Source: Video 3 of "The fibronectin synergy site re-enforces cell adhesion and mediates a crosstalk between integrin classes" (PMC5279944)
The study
The authors mutate the synergy site of fibronectin (a second integrin-binding site next to the RGD motif) in mice, and test in animals, platelets and cultured fibroblasts what the site does for cells that bind fibronectin through different integrin classes.

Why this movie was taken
It is the wild-type fibronectin condition of a pair; the companion movie uses fibronectin with the mutated synergy site. The cells are pKO-β1 fibroblasts: immortalised mouse kidney fibroblasts lacking αv, β1, β2 and β7 integrins, with β1 put back so that they express α5β1 but no αv integrins. They were starved overnight, then placed on slides coated with purified mouse plasma fibronectin (10 µg/ml). Single panel, greyscale transmitted light, no fluorescent marker. One frame every 90 s; the printed clock (h:min:s) runs from 00:00:00 to 03:00:00. A scale bar is drawn in the first frame but its length is not given.

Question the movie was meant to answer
How do the shape, area and position of these cells behave over time on wild-type fibronectin?

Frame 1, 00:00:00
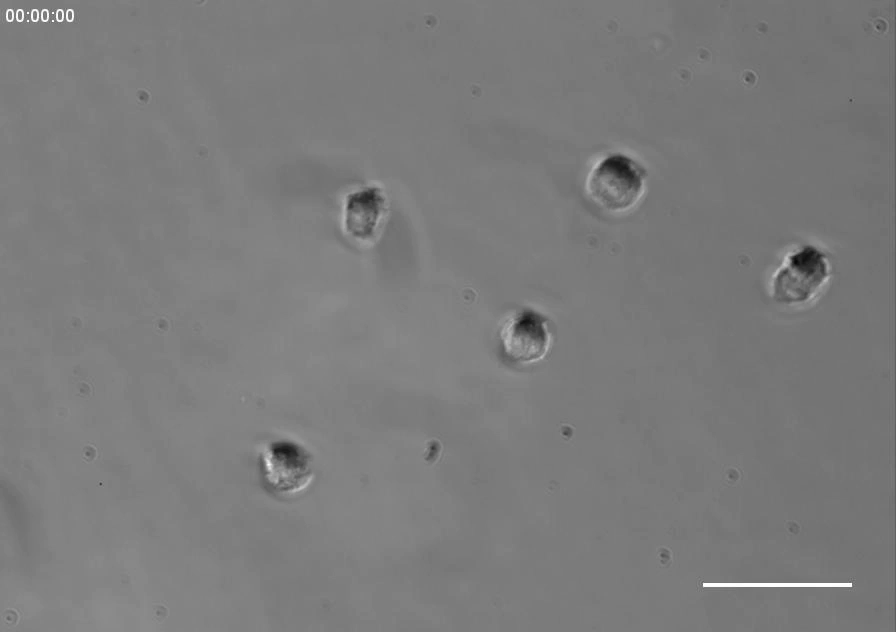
These fibroblasts have just been placed on plasma fibronectin and must use α5β1 integrin to hold it, because αv integrins, the other main RGD-binding class, are missing. Fibronectin offers α5β1 two contacts: the RGD motif in its tenth type III repeat, and the synergy site in the ninth, which is known from other work to strengthen the bond, particularly under load. Bound integrins normally cluster and recruit talin and kindlin, which link them to actin; signalling through FAK, Src and Rac then drives Arp2/3-dependent protrusion, while myosin II pulls on the new adhesions. A suspended cell thereby flattens, and may polarise and crawl. With both sites intact here, the movie sets the reference for how fast and how stably α5β1 alone supports this.

At time zero the cells have not spread. All five are compact and thick, with sharp, strongly refracting edges and no visible lamella, as expected while cortical tension still rounds the cell. Two are slightly angular or lobed, probably from blebbing or uneven early contact, though the image cannot separate these. The cells lie apart, so early spreading should reflect cell–matrix rather than cell–cell contact. Integrins and adhesions are unlabelled, so their engagement must be inferred from shape.

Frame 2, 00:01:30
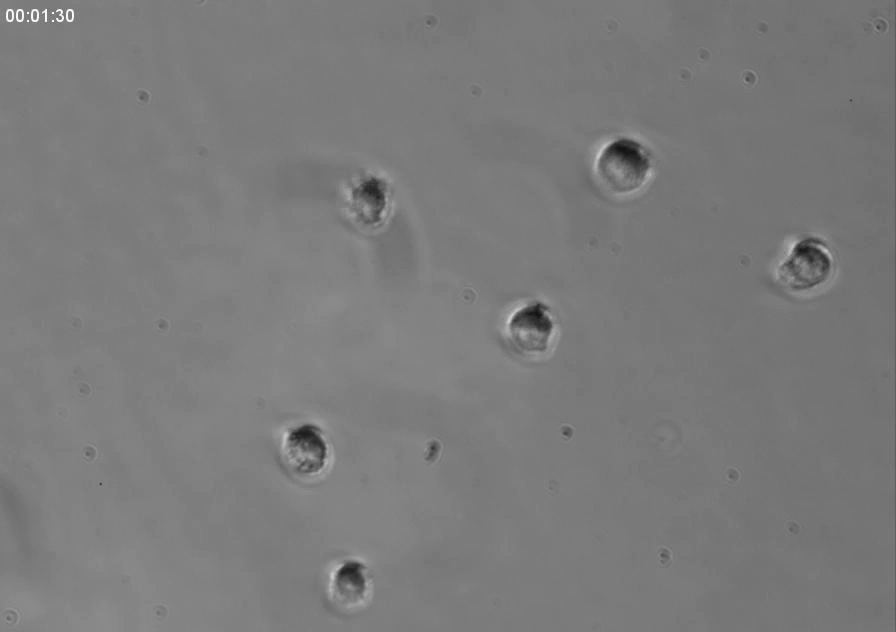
The cells are still settling, and at least one does not yet hold the fibronectin firmly. All five shift the same way in 90 s, four of them by about a fifth to a third of a cell diameter and the cell farthest to the lower left by nearly half. Rounded cells without a lamella do not crawl in concert, so the common part of this shift reflects the slide or residual flow in the medium, which one interval cannot separate; the small specks that stay still may lie in the optics and are no reference. The extra travel of the lower-left cell fits looser tethering, with few load-bearing α5β1 bonds yet, though the bonds are unseen. A sixth round cell has appeared near that cell, having either drifted in or sunk from the medium.

No cell has begun to spread. Most look rounder, as cortical tension would make them, although a focus change contributes to the smoother outlines. One cell instead has a ragged margin with small knobs all around, probably blebs or short protrusions probing the surface. Another keeps its notched lobe.

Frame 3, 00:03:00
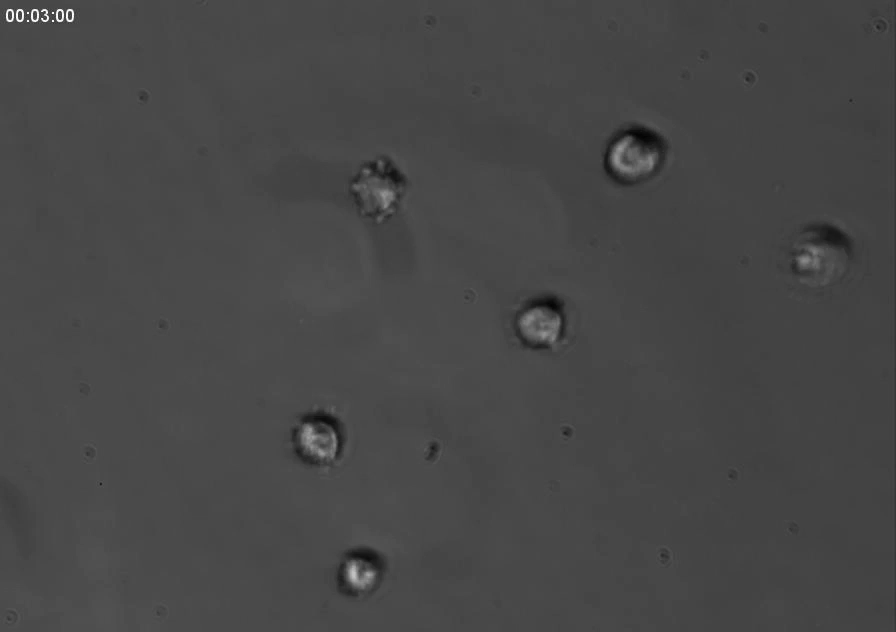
The fibroblasts are still close to the lag before spreading, with cortical tension holding all six bodies thick. Their surfaces are becoming active, though. The knobbed cell now carries discrete projections around its whole margin, and finer ones fringe the cell to its lower left. These are probably small blebs or filopodia-like probes that could bring α5β1 to the fibronectin, but the image cannot tell them apart. The cell farthest to the right, and less clearly the central cell, has a narrow, very faint skirt beyond its dark edge, which may be the first lamella. The focus and brightness change also sharpens such edges, and it accounts for the brighter cell centres, so those are not evidence of flattening. The notched lobe is no longer resolved for the same reason.

All the cells shift together again, by about a quarter of a diameter. The small specks neither move nor change focus, so they may be dirt in the optics and give no reference. This shift therefore shows neither migration nor weak attachment.

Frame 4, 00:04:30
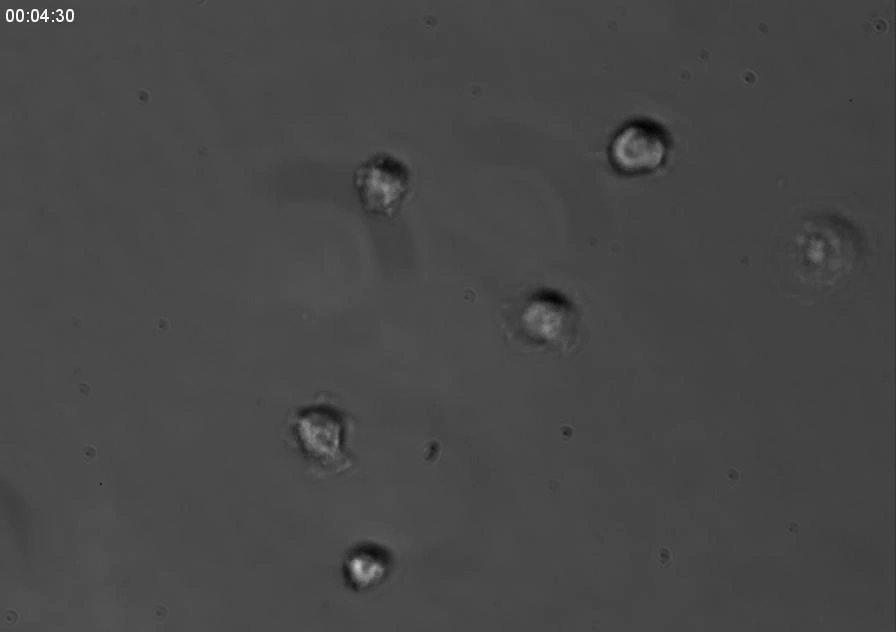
The first fibroblasts are leaving the lag and starting to spread on fibronectin, at different times. The cell farthest to the right has lost most of its dark, refracting edge and now shows a granular centre within a broad, faint margin, much wider than its earlier skirt, as if it were flattening in all directions. The cell alone lifting out of focus could look similar, so persistence must decide.

The central and lower-left cells keep thick bodies but have extended thin, irregular fringes beyond them, where there were only fine projections or a trace of a skirt before. Probably α5β1 bonds are now triggering Rac- and Arp2/3-driven actin protrusion. The knobbed cell has fewer projections, which suggests that most were transient. The upper-right cell, with at most a few fine processes, and the lowest cell remain rounded. Their small common shift is again not migration.

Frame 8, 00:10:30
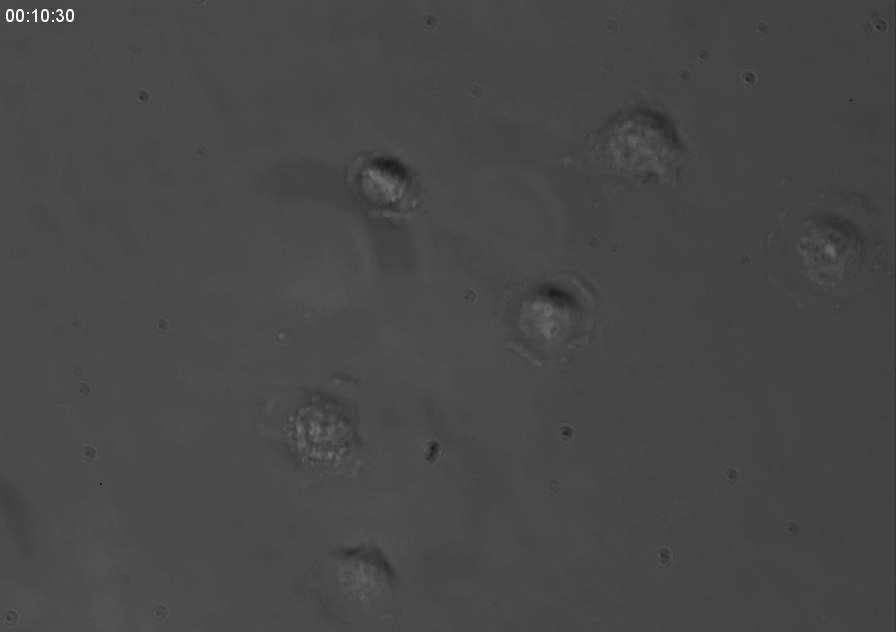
All six fibroblasts are now spreading, so α5β1 alone supports the switch from rounded to flattened within about ten minutes. The rightmost cell keeps and widens its faint margin, which supports real flattening there rather than a lift out of focus. The cells differ mainly in when they start. The lower-left cell pushes out irregular lobes by 00:06:00 and then thins to a granular centre. The upper-right cell flattens from about 00:07:30, extending a tapered process on its left. The lowest cell stays round until 00:07:30, shows a small fringe at 00:09:00 and collapses its thick body within the next 90 s. Such a lag followed by a rapid change suggests a threshold of integrin engagement, after which Arp2/3-driven protrusion outpaces cortical tension.

The central cell's fringe has become a nearly complete lamella with ridges, probably ruffles, at its rim, though its body remains thick. The formerly knobbed cell is slowest, with only a narrow skirt. The cell bodies hold their places, so this is spreading without evident migration.

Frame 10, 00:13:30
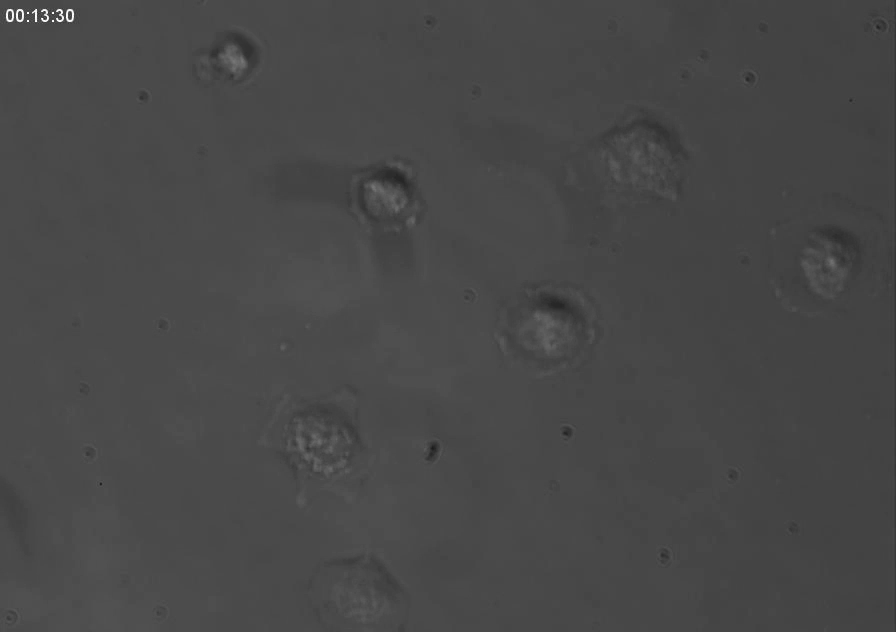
The fibroblasts are turning their first α5β1 contacts into broader, thinner bodies. The lowest cell goes furthest, losing most of its refracting edge and becoming a wide, angular sheet, and the upper-right cell also flattens and squares off. The lower-left cell's lobes give way to a thin margin with pointed corners by 00:13:30. This probably reflects myosin II pulling the edge in between anchored adhesions, though filopodia or uneven protrusion could look similar.

In the central cell, ridges at the rim change position from frame to frame, as expected of actin ruffles that form and fold back. The rim hardly advances while the thick body broadens beneath it. The rightmost cell keeps its wide, nearly circular lamella around a compact centre, and the formerly knobbed cell still lags, with a thick body and a narrow, knobby skirt.

A seventh, rounded cell with a side lobe, absent at 00:12:00, has probably settled from the medium, so its spreading lag starts later. All the others share one small shift, so there is still no evidence of migration.

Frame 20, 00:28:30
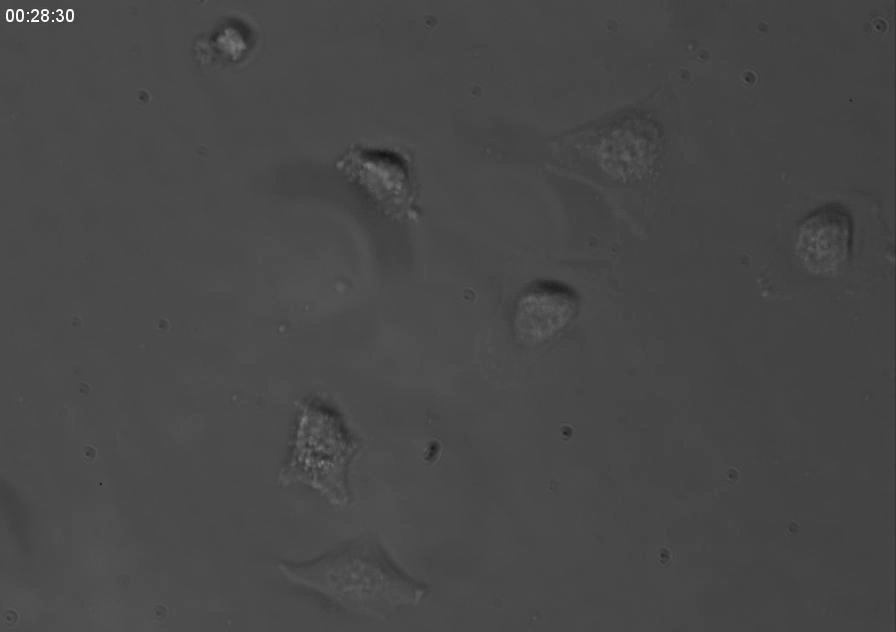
The fibroblasts are breaking symmetry: radial spreading gives way to cornered shapes, probably because RhoA–myosin II tension pulls the edge inward between α5β1 adhesions that hold. The lowest cell draws out into a thin spindle with two pointed ends, and the upper-right cell becomes a broad triangle with a long, concave lower-left edge. The lower-left cell takes another route, giving up much of its wide skirt by 00:18:00 and then lengthening into a narrow, thick wedge with corners, so protrusion there is reversible.

The central cell's ruffled rim gives way to a much fainter, wider margin by 00:21:00, probably a thin lamella, around a compact body. The rightmost cell keeps a wide lamella whose outline is hard to trace, but its body draws back up into a compact mound with a strong refracting edge by about 00:21:00, so its early flattening partly reverses while its rim stays out. The formerly knobbed cell finally elongates between two ends but stays thick, while the late-arriving seventh cell remains round after about 15 minutes.

Apart from a shared drift, the bodies largely hold their places, so polarity is appearing before clear migration.

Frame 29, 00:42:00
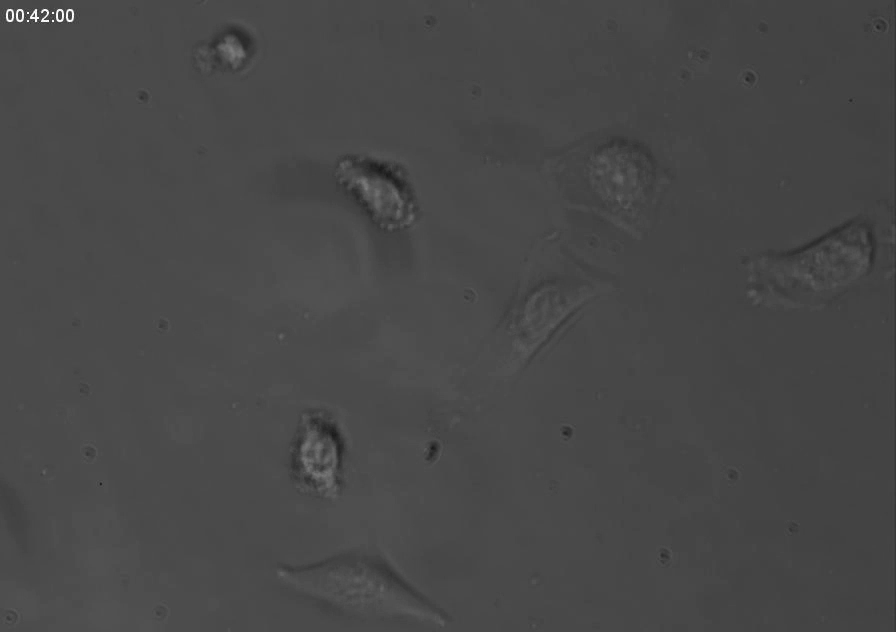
The fibroblasts on α5β1 are diverging: some turn symmetry breaking into directed extension, while others pull back. The central cell's thick body collapses between 00:30:00 and 00:36:00 and lengthens beside a straight, taut edge with fine parallel lines, probably contractile actin bundles strung between adhesions. Its faint lamella advances toward the lower-left cell, with small ruffles at its tip. In the rightmost cell, ruffling on the side facing the other cells precedes the body broadening that way, leaving a long cell with a blunt front and a concave flank. The lowest cell extends only one tip while the other holds.

The upper-right cell loses its far apex and its body shifts toward the central cell by more than the shared drift, the first hint of individual translocation. The lower-left cell instead withdraws its corners by about 00:36:00 and becomes a narrow, knobby oval, so its tension probably outpaced adhesion or protrusion. The formerly knobbed cell stays thick, and the late arrival stays round after nearly half an hour.

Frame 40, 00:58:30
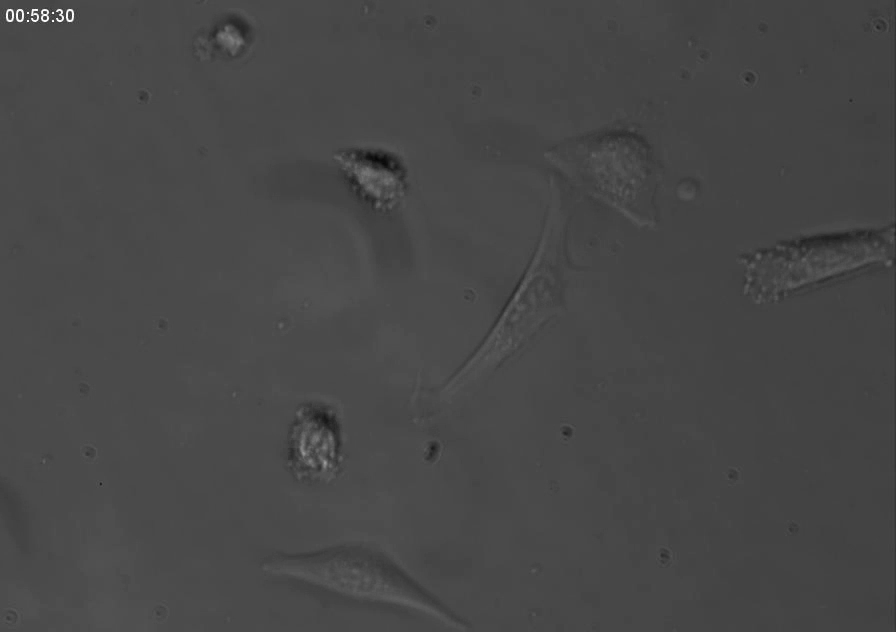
The α5β1-bearing fibroblasts that have spread are now elongating and tensing between anchored ends rather than crawling. The central cell changes most. Its leading tip reaches toward the lower-left cell until about 00:48:00 and then stalls, although ruffles there keep changing, so protrusion is probably balanced by retraction. Its opposite end draws out toward the upper-right cell until their tips lie close together, though contact is unclear. As it does so the taut edge changes sides: the straight flank of 00:42:00 fades and by about 00:50:00 a long, smooth one runs along the opposite side, facing the formerly knobbed cell, as expected if myosin II now pulls between new adhesions at the two ends. The other margin keeps only a small arc and spur beside the nucleus, which itself hardly moves beyond the shared drift.

The rightmost cell ruffles along its front and flank, then narrows by 00:58:30 into a straight-sided, thicker rod whose beaded front has not advanced, probably through lateral contraction. The upper-right cell broadens back into a firm-edged triangle, and the lowest cell lengthens at both tips. The formerly knobbed and lower-left cells shorten and stay thick, and the late arrival is still round after about 45 minutes, so spreading remains very uneven.

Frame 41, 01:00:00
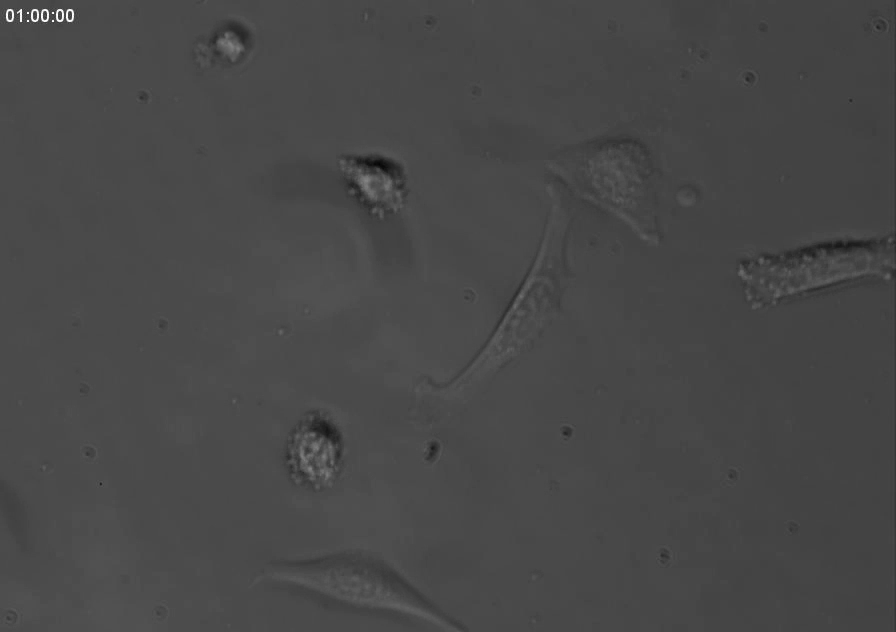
The central fibroblast holds its tension between two anchored ends while its leading tip keeps remodelling. The upright ruffle at that tip is gone, and the taut flank now curves into a small rounded lobe at the corner of the faint lamella, with no clear net advance. Probably Arp2/3-driven protrusion is being renewed there while actomyosin bundles pull along the flank against α5β1 adhesions that hold. The nuclear region moves only with the shared drift, so this is still not crawling. The opposite end carries a small knob close beside the upper-right cell, but overlap or contact cannot be told from near approach.

The upper-right cell's lower corner extends slightly beyond the drift, while its apex facing the central cell looks fainter. The lower-left and formerly knobbed cells stay thick with beaded margins, the former rounding a little, which suggests that cortical tension still dominates there. The rightmost and lowest cells keep their elongated shapes, and the late arrival remains round.

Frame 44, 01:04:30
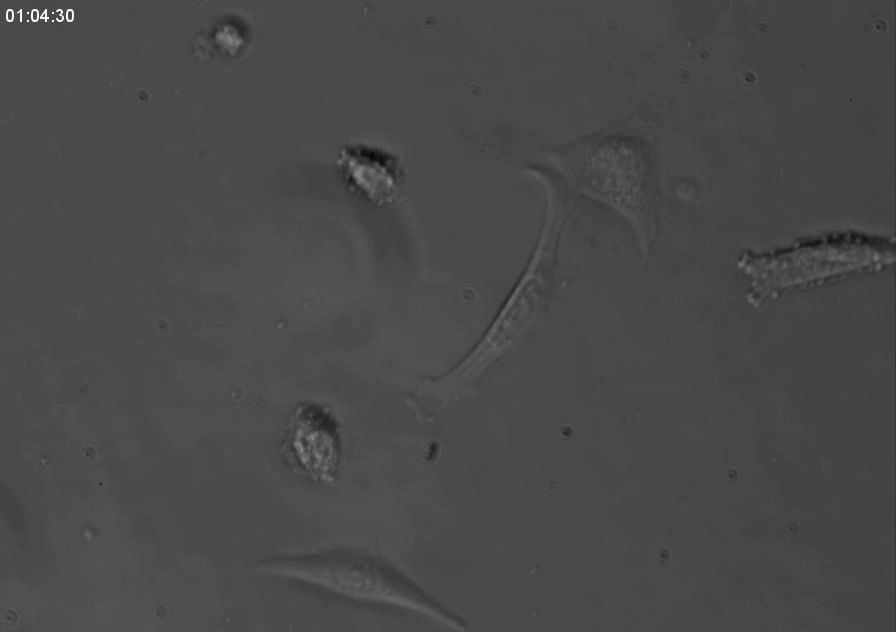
The central fibroblast is re-steering its rear end while its body stays under tension. By 01:03:00 the process beside the upper-right cell hooks sideways around that neighbour's near apex, and by 01:04:30 it has lengthened into a thin curve, with the taut flank continuous into it. Actin protrusion has probably turned toward free fibronectin, with new α5β1 contacts anchoring the hook. Contact-triggered repulsion could contribute, but contact remains unproven. At the opposite tip the rounded lobe gives way to a ragged, ruffling rim that edges out slightly, so both ends remain active while the nuclear region shows only the shared drift.

The upper-right cell is spreading away from this neighbour: a very faint sheet, probably lamella, appears beyond its far upper edge, while its lower corner thins into a tapered tip. The rightmost cell's blunt front becomes notched between two corners, as expected if tension draws in the edge between holding points. The lower-left cell regains slight corners but stays thick; the late arrival remains round.

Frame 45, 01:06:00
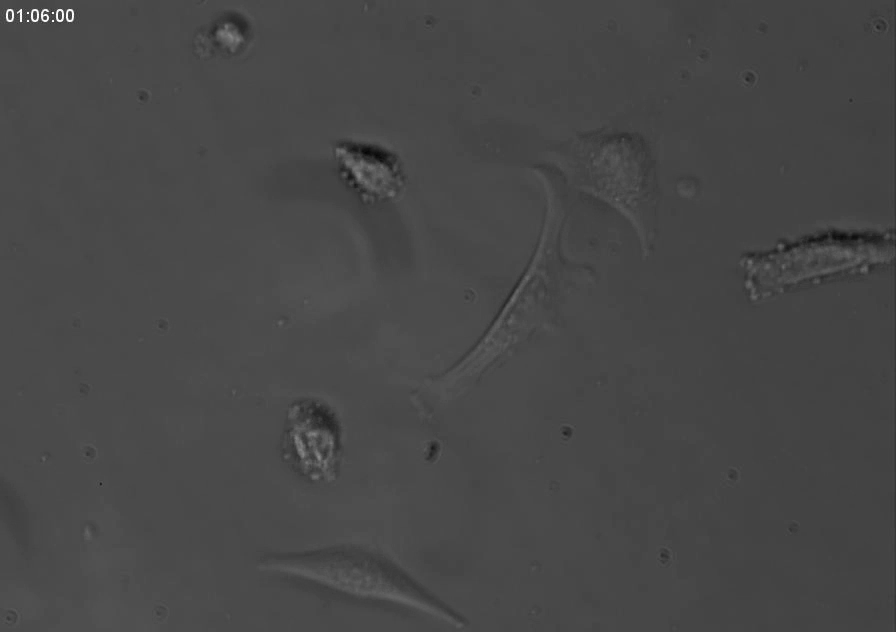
The central fibroblast is reopening a protrusive front along its side, while its opposite flank stays taut. On the concave-flank side nothing gives way, but the margin facing the rightmost cell, which carried a small arc and spur until about 01:00:00, then became smooth and had only a small knob at 01:04:30, now bulges into a thin sheet with a curved edge and a pointed projection at about the same site. Local Rac–Arp2/3 activity has probably been released there again, with new α5β1 contacts forming on the fibronectin, and the arc between the projection and the rear process suggests an edge under tension between holding points. The hooked rear process persists, and the leading tip stays faint without net advance. The nuclear region again follows only the shared drift.

The rightmost cell loses the notch in its front, which becomes nearly straight as its lower corner draws in, so that corner was short-lived. The upper-right cell keeps its curved, tapered lower corner, but the faint sheet beyond its upper edge is no longer distinct, so its outgrowth there is unconfirmed. The lower-left cell rounds again, losing the corners it had regained, while the formerly knobbed cell becomes more angular but stays thick; the late arrival remains round.

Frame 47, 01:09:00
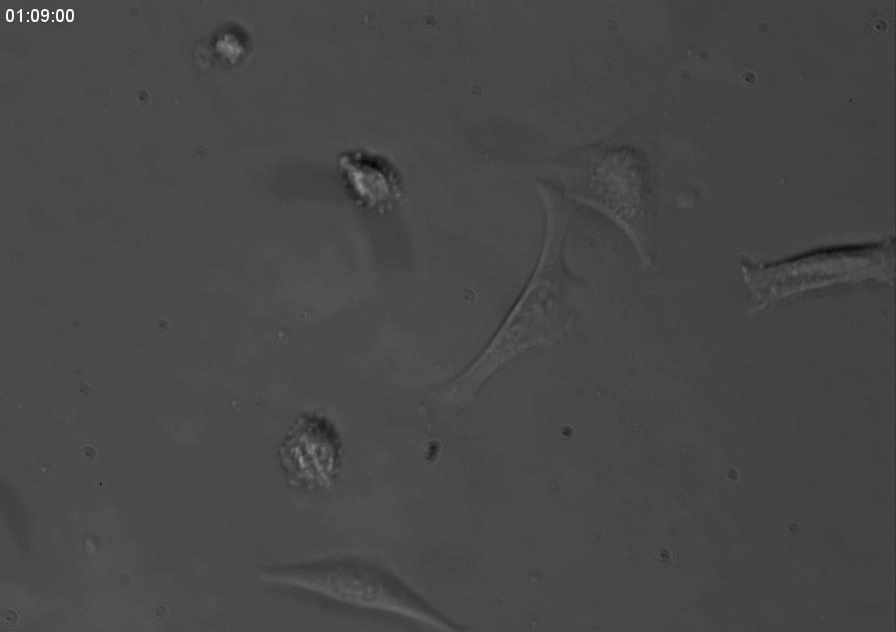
The central fibroblast is shifting its mass toward the new side front, while its two older ends become less active. The side bulge carries a short ridge, probably an actin ruffle, at its lower corner at 01:07:30. By 01:09:00 the granular cytoplasm has broadened into it, making the middle of the cell a low triangle, although the earlier pointed projection fades. New α5β1 contacts there could support both the spreading and the redirected pull. Meanwhile the leading tip loses most of its ragged rim and draws back slightly, and the rear hook shortens and straightens beyond the shared drift. The opposite flank stays taut, so retraction is local. The widening is not yet clear translocation of the nucleus.

The rightmost cell's margin becomes less beaded and its front indents again between two corners, consistent with renewed tension between holding points. A faint border reappears beyond the upper-right cell's far edge, giving modest support for a lamella there. The lower-left cell rounds and widens slightly with a finely fringed margin, but remains thick; the late arrival remains round.

